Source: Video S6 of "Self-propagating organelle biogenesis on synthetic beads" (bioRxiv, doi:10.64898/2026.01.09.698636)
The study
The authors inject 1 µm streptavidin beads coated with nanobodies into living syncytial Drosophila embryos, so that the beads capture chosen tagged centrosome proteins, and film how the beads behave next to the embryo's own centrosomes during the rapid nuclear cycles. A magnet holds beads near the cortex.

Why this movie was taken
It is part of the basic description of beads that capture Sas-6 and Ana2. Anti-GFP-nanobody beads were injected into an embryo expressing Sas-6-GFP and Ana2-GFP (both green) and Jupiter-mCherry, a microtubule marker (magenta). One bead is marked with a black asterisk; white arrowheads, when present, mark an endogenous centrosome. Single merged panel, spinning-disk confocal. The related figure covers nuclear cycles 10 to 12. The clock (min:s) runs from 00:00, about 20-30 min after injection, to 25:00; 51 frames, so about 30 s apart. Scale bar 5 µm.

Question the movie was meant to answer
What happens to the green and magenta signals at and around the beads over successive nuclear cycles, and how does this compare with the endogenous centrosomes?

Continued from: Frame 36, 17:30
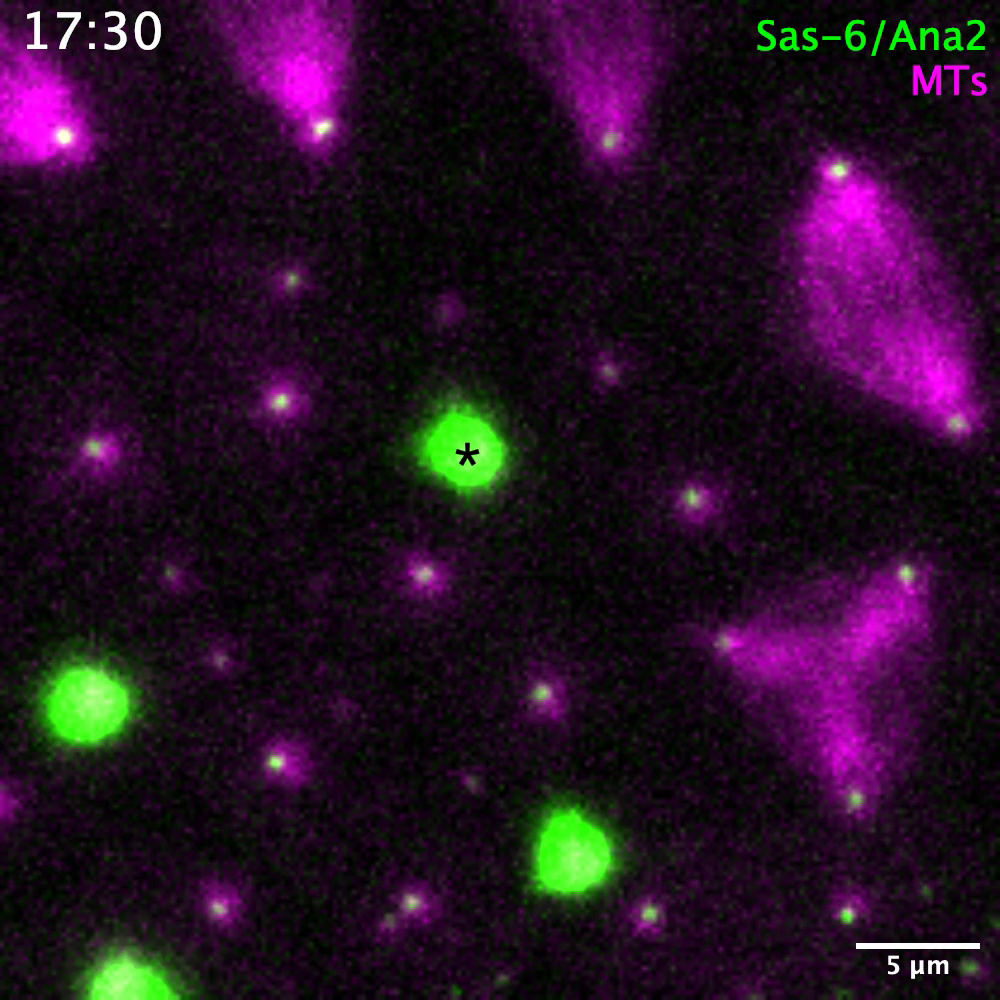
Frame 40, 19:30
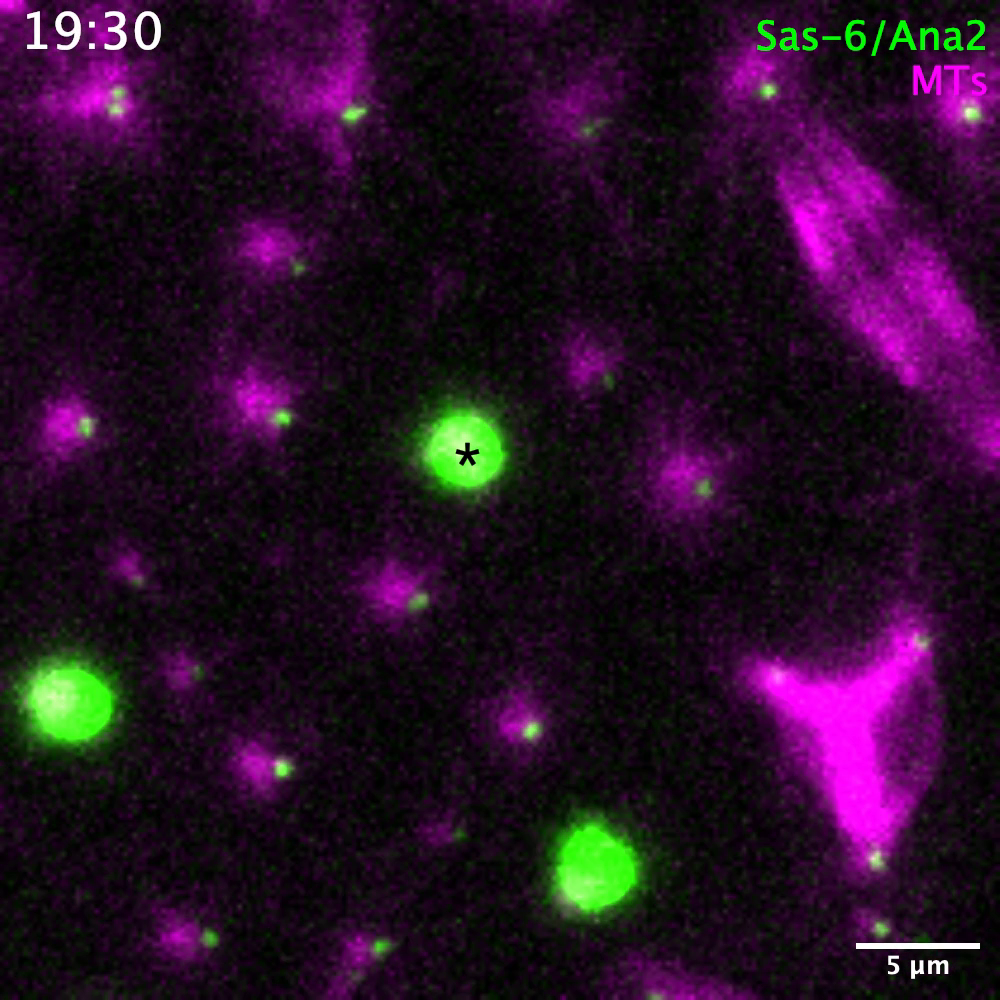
The embryo's normal spindles pass through anaphase B toward telophase, but the three-poled spindle has not yet elongated with them. The neighbouring bipolar spindle lengthens slowly from 11.1 to 12.8 µm by 18:30, then to 14.0 µm by 19:00; by 19:30 its visible pole sits well clear of a loose bundle of midzone microtubules. In the Y-shaped spindle, the bead-derived focus instead draws closer to the upper endogenous pole (7.8 to 6.0 µm), while the two endogenous poles stay about 9 µm apart. Its Jupiter rises sharply, so microtubules gather or stabilise without any clear midzone. Three competing poles may hinder productive sliding, or a local checkpoint may be delaying this spindle; chromosome fate is unseen.

The isolated foci dim until about 18:30, then regain broad Jupiter clouds by 19:30, repeating the reversible mitotic-exit response. Their shared one-sided offset is probably motion between exposures. One endogenous centrosome resolves into two Sas-6/Ana2 points, suggesting disengagement. The beads show no clear new release.

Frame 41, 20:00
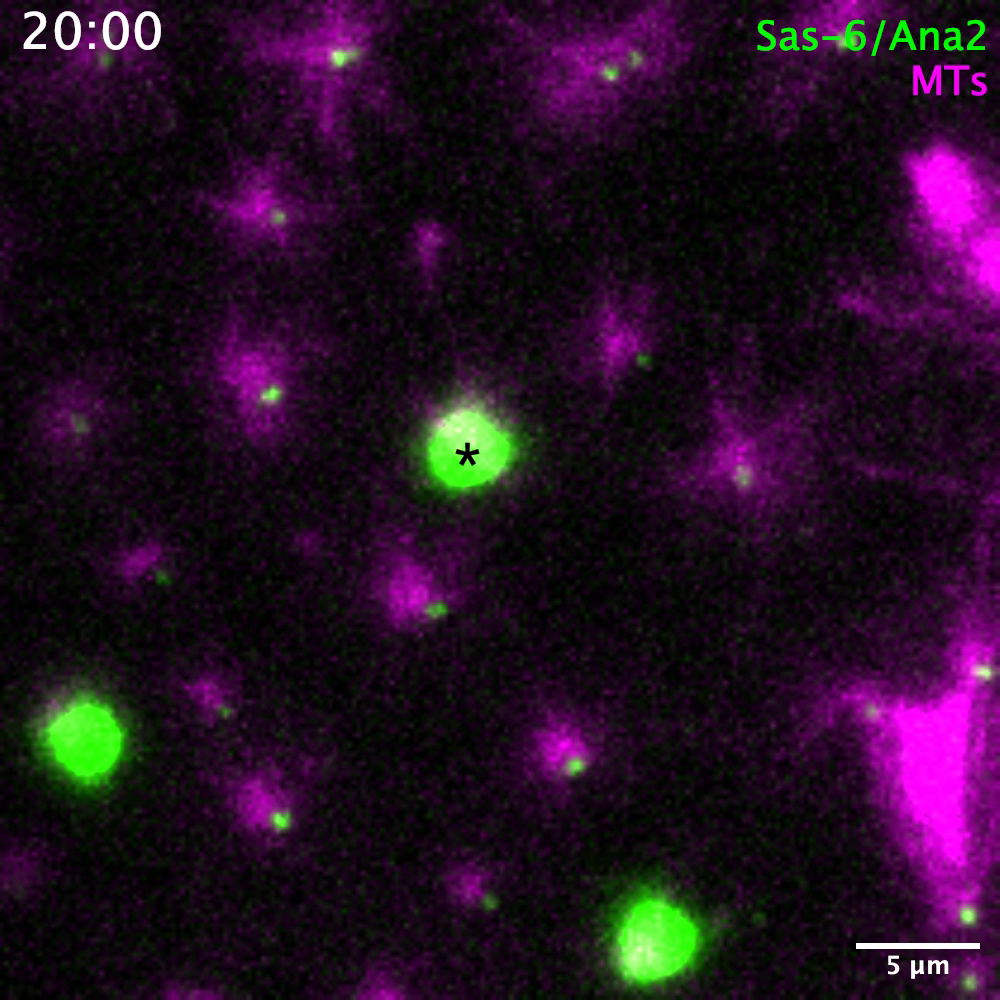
The three-poled spindle now appears to be leaving mitosis too, but it trails its neighbour. Its two upper arms merge into one broad wedge of dense Jupiter as the bead-derived focus draws closer to the upper endogenous pole (6.0 to 4.8 µm), while the endogenous poles part slightly, from 8.9 to 9.8 µm. The dense microtubules pull back from the Sas-6/Ana2 points, and loose fibres fan outward from the focus. Pole clustering, perhaps by minus-end motors, may be turning the Y into a lopsided bipolar array. The neighbouring spindle's midzone has already compacted into bright halves, as at 10:30, so any checkpoint delay in the abnormal spindle is brief, and slower mechanics could explain the lag equally well.

Isolated foci keep rebuilding asters: the one right of the marked bead gains radiating arms around its core. Jupiter also returns along the upper edge of the marked bead, without a release. A centrosome above it, which tipped a spindle until 19:00, resolves into two Sas-6/Ana2 points about 1.2 µm apart, consistent with disengagement.

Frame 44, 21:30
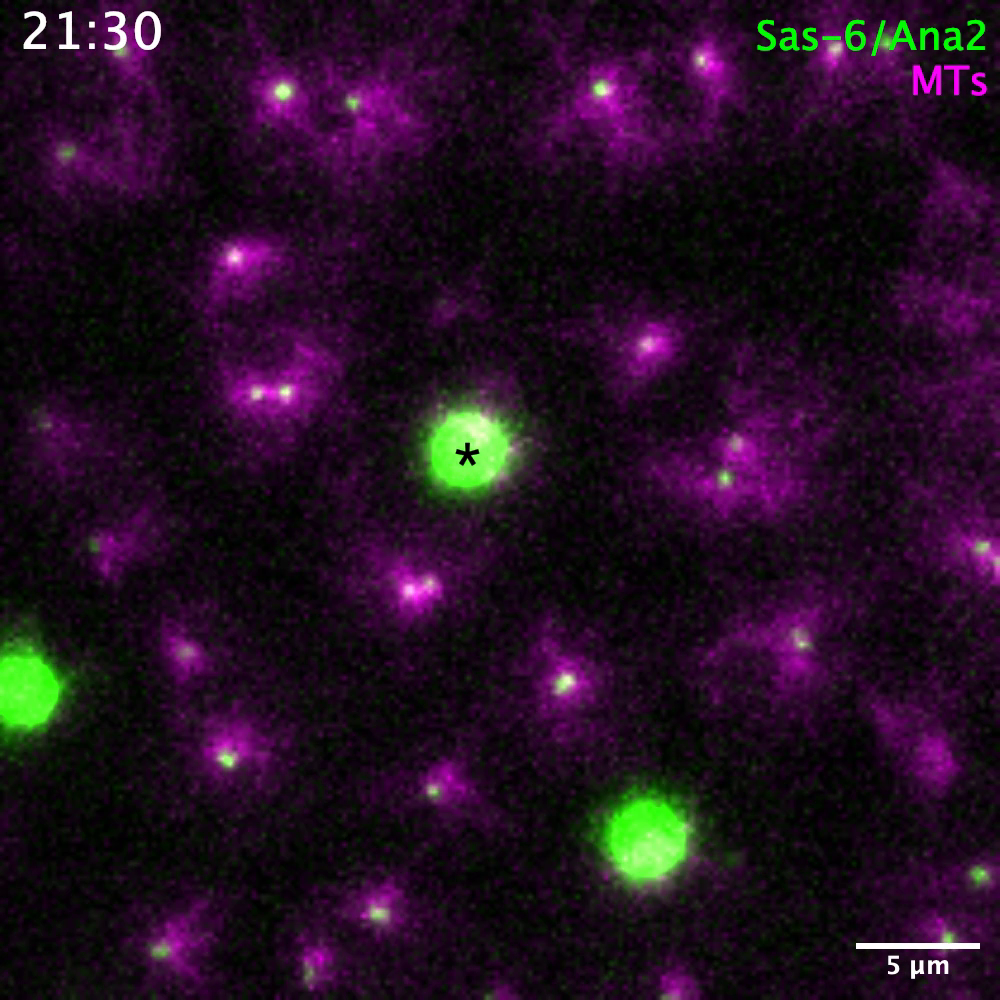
The embryo enters interphase, and several isolated foci now resolve into Sas-6/Ana2 pairs. The foci left of, right of and beneath the marked bead carry two points about 1.2, 1.5 and 0.9 µm apart; the left pair's points each sit on a Jupiter focus, joined by a bridge. This is the clearest evidence yet that these foci duplicate and disengage like centrosomes, even without an obvious nucleus, although a cartwheel cannot be seen. Two centrosomes above the marked bead are further along, one pair parting from about 1.2 to 4.2 µm.

The three-poled spindle finishes mitosis as a roughly bipolar array, about half a minute to a minute behind its neighbour. Its wedge is a compact block by 20:30 and a two-halved midzone by 21:00, then fades, while its endogenous poles part from about 9.8 to 13 µm. The extra pole therefore delayed elongation without blocking it. The bead-derived focus swings back from 4.8 to about 8 µm from the upper pole, so pole clustering was temporary.

The beads keep weak Jupiter rims, with no clear release.

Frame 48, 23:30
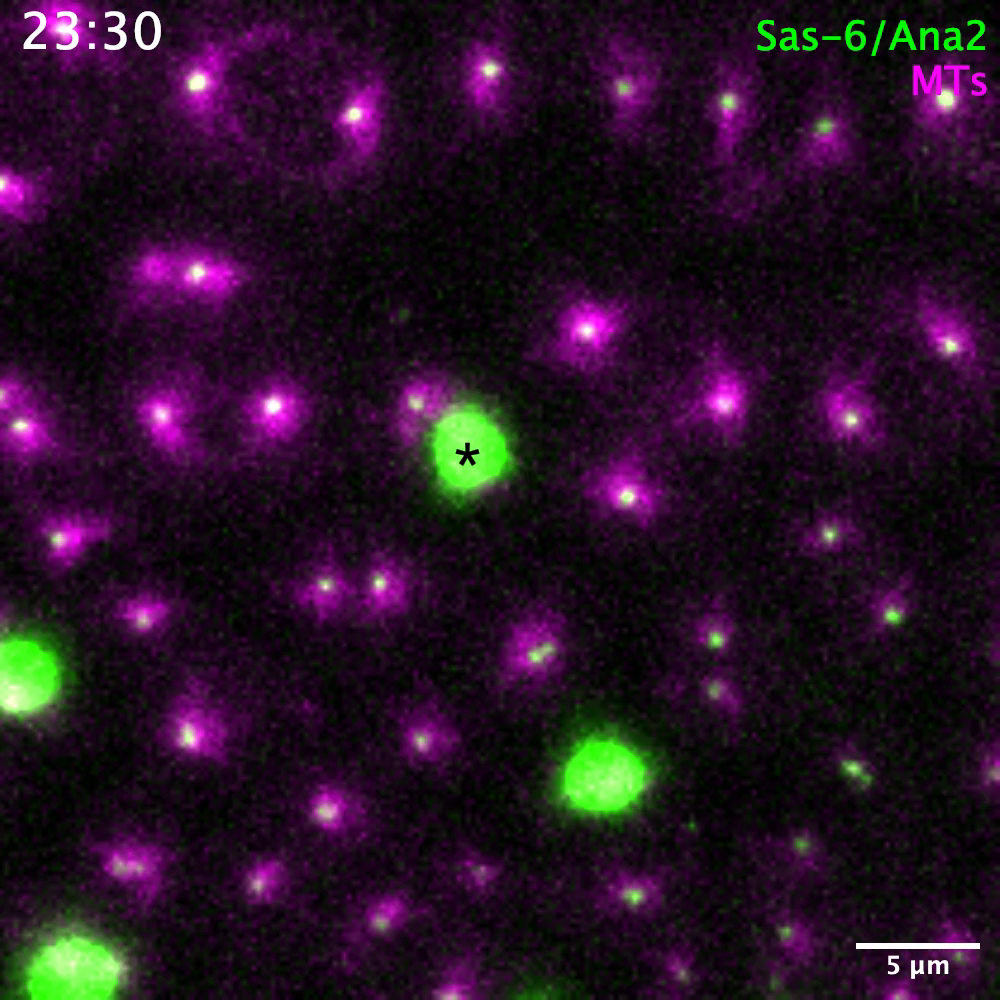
The embryo is in interphase, and the bead-derived foci complete a centrosome-like split alongside the endogenous centrosomes. The pair right of the marked bead parts from about 1.5 to 5.4 µm, fastest before 22:30, and the left pair from 1.2 to 4.5 µm. Each half keeps its own Sas-6/Ana2 core and compact Jupiter aster. These partners are better matched than those of the previous cycle, which strongly favours duplicated, disengaged centrioles over shed pericentriolar material. The pair beneath the marked bead lags, reaching only 2.2 µm. Nearby endogenous pairs widen from 2.8 to 6.2 and 4.2 to 5.4 µm, one of them flanking a nucleus faintly outlined by Jupiter.

The former third spindle pole also resolves into two cored foci, about 2.1 µm apart, and that spindle's upper endogenous pole becomes a pair about 4.1 µm apart, so taking part in the abnormal spindle did not prevent splitting. Both pairs dim in Jupiter after 23:00, and the lower endogenous pole has carried little since 22:00.

The marked bead begins another release: a Jupiter patch on its upper edge shifts to the upper left by 22:30 and becomes a cored focus about 2.8 µm from the bead's centre by 23:30. Release therefore recurs after this mitotic exit, as after the two before it.

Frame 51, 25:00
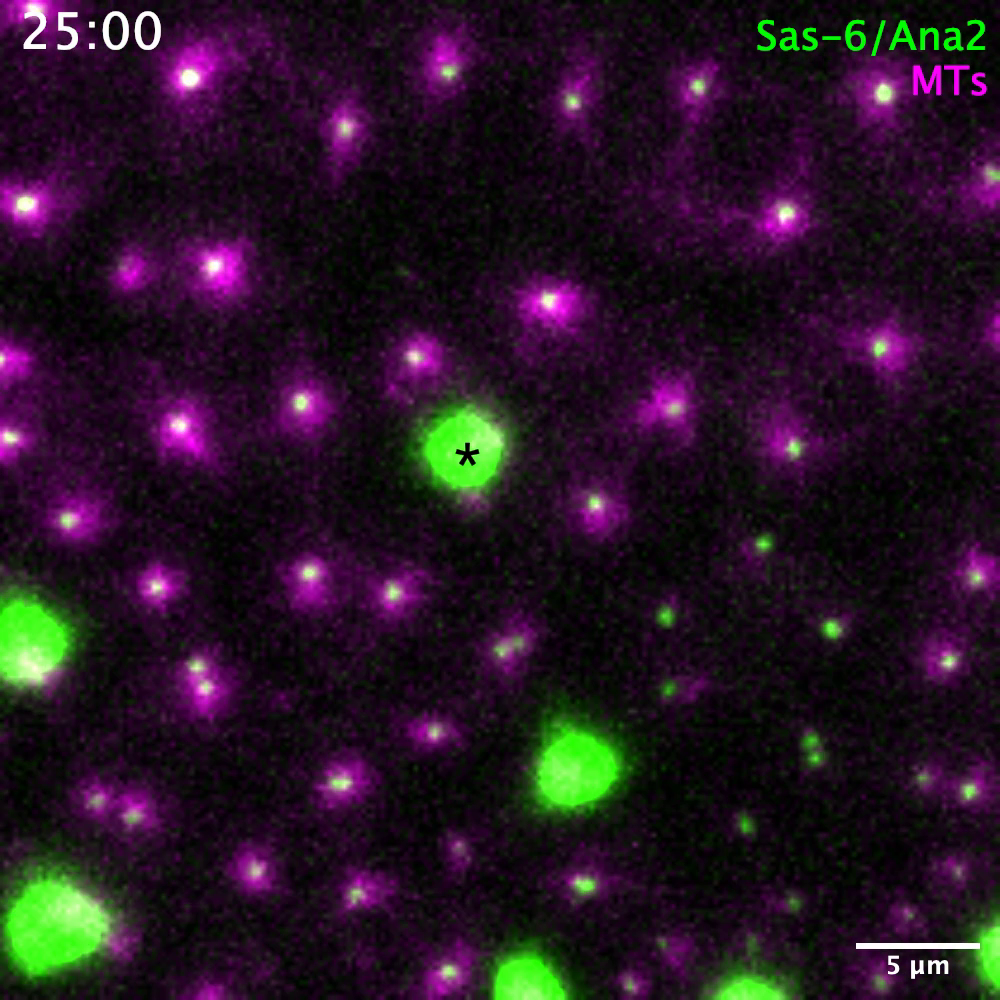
The embryo stays in interphase, and both release and splitting continue. The marked bead's new focus moves steadily away, from about 2.8 to 4.2 µm from the bead's centre, keeping its Sas-6/Ana2 core and Jupiter aster; faint new Jupiter patches appear below this bead and beside the lowest-left one. The lagging pair beneath the marked bead widens from 2.2 to 3.4 µm. Two foci nearer the left-hand beads separate later, one reaching about 1.6 µm and the other resolving into two cores about 0.9 µm apart. Timing therefore varies between foci within the shared cycle.

An endogenous pair bordering a Jupiter-outlined nucleus parts from about 4.0 to 6.2 µm.

Right of the lower-right bead, the centrosomes that served the three-poled spindle lose most Jupiter but keep sharp Sas-6/Ana2 cores. This group includes the bead-derived third-pole pair and both former endogenous poles, the upper now two centrosomes about 4.3 µm apart and the lower a close pair. Jupiter at the third-pole and upper pairs falls to less than half its 23:00 level, while most centrosomes and foci elsewhere change little, so this is neither the shared mitotic dimming nor a weakness peculiar to bead products. The cores stay as bright as their neighbours', which makes defocus unlikely. The abnormal mitosis may have led to local centrosome inactivation, but a neighbouring focus that was not a pole also dims, so the cause is open. Cored bodies thus persist and split, but their microtubule-organising strength varies. Whether bead-derived ones contain true centrioles needs electron microscopy.

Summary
The syncytial embryo's shared cell cycle drives its own centrosomes and also the Sas-6/Ana2 beads. At 00:00 the beads hold abundant Sas-6/Ana2 but little Jupiter, while the endogenous centrosome organises a spindle half. From mitotic exit into interphase (00:30-06:00), Jupiter-labelled foci gather at bead surfaces and move away, and several carry Sas-6/Ana2 cores from 04:00-05:00. In the next mitosis (07:00-10:00), endogenous centrosomes build spindles; most detached foci lose Jupiter, then rebuild asters at exit.

A second release follows (11:30-13:30), and older foci begin to split unequally. In the third mitosis, a focus that left the lower-right bead at about 05:00 becomes an extra spindle pole (16:30-17:30); that spindle elongates late as a roughly bipolar array (20:00-21:30). Isolated foci then resolve into better-matched, cored pairs (21:30-25:00) while the marked bead releases again. Beads probably template centriole-like bodies that recruit pericentriolar material, leave and duplicate, with mitotic exit probably permitting both release and disengagement.

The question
The movie answers this clearly for visible behaviour, but only partly for mechanism. Beads stay bright with Sas-6/Ana2 throughout, too saturated to show loss or growth. Jupiter rises at their surfaces around each mitotic exit and is almost absent in mitosis, and cored microtubule-organising foci leave (03:30-06:00, 11:30-13:30, 23:30-25:00). In a companion movie, beads holding Plk4 instead show no such halo or foci. Endogenous centrosomes split at similar times, but as matched pairs, and build spindles in mitosis, whereas most isolated foci dim (07:00-08:30, 17:30); Jupiter on the outer side of the endogenous poles also falls, so the difference lies mainly in the spindle array. Detached foci later separate into pairs like centrosomes (21:30-25:00), and one serves as a spindle pole (17:30). The beads themselves do not visibly divide. True centriole structure and pericentriolar composition remain unshown.

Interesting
1. Isolated foci lose microtubules in mitosis and regain them at exit, while one beside a nucleus joins a spindle. Normal fly centrosomes also lose pericentriolar material and microtubules as mitosis begins, through high Cdk1 activity [PMC10898259], so the foci may simply obey the same clock; chromatin-derived Ran-GTP may add the spindle array, and tubulin competition is possible. The pattern is well supported, the cause uncertain. Test: image γ-tubulin and Cnn, and perturb Ran locally or Cdk1 globally.

2. Release recurs after each of three mitotic exits. A disengagement-like step, perhaps needing Polo or separase, may free bodies from the bead. I am fairly confident of the timing but not of the mechanism. Test: arrest embryos in interphase or mitosis, or inhibit Polo, and count releases.

3. By 25:00, the centrosomes that served the three-poled spindle, endogenous as well as bead-derived, keep sharp Sas-6/Ana2 cores but little Jupiter. Faulty mitosis might have triggered local centrosome inactivation, as linked to Chk2 in fly embryos with damaged DNA [PMC3566930]. A nearby focus that was not a pole also dims, and in a companion movie the poles of a first three-poled spindle kept their microtubules in the next interphase, so my confidence is low. Test: repeat in Chk2 mutants with z-stacks, labelled histone and Cnn.

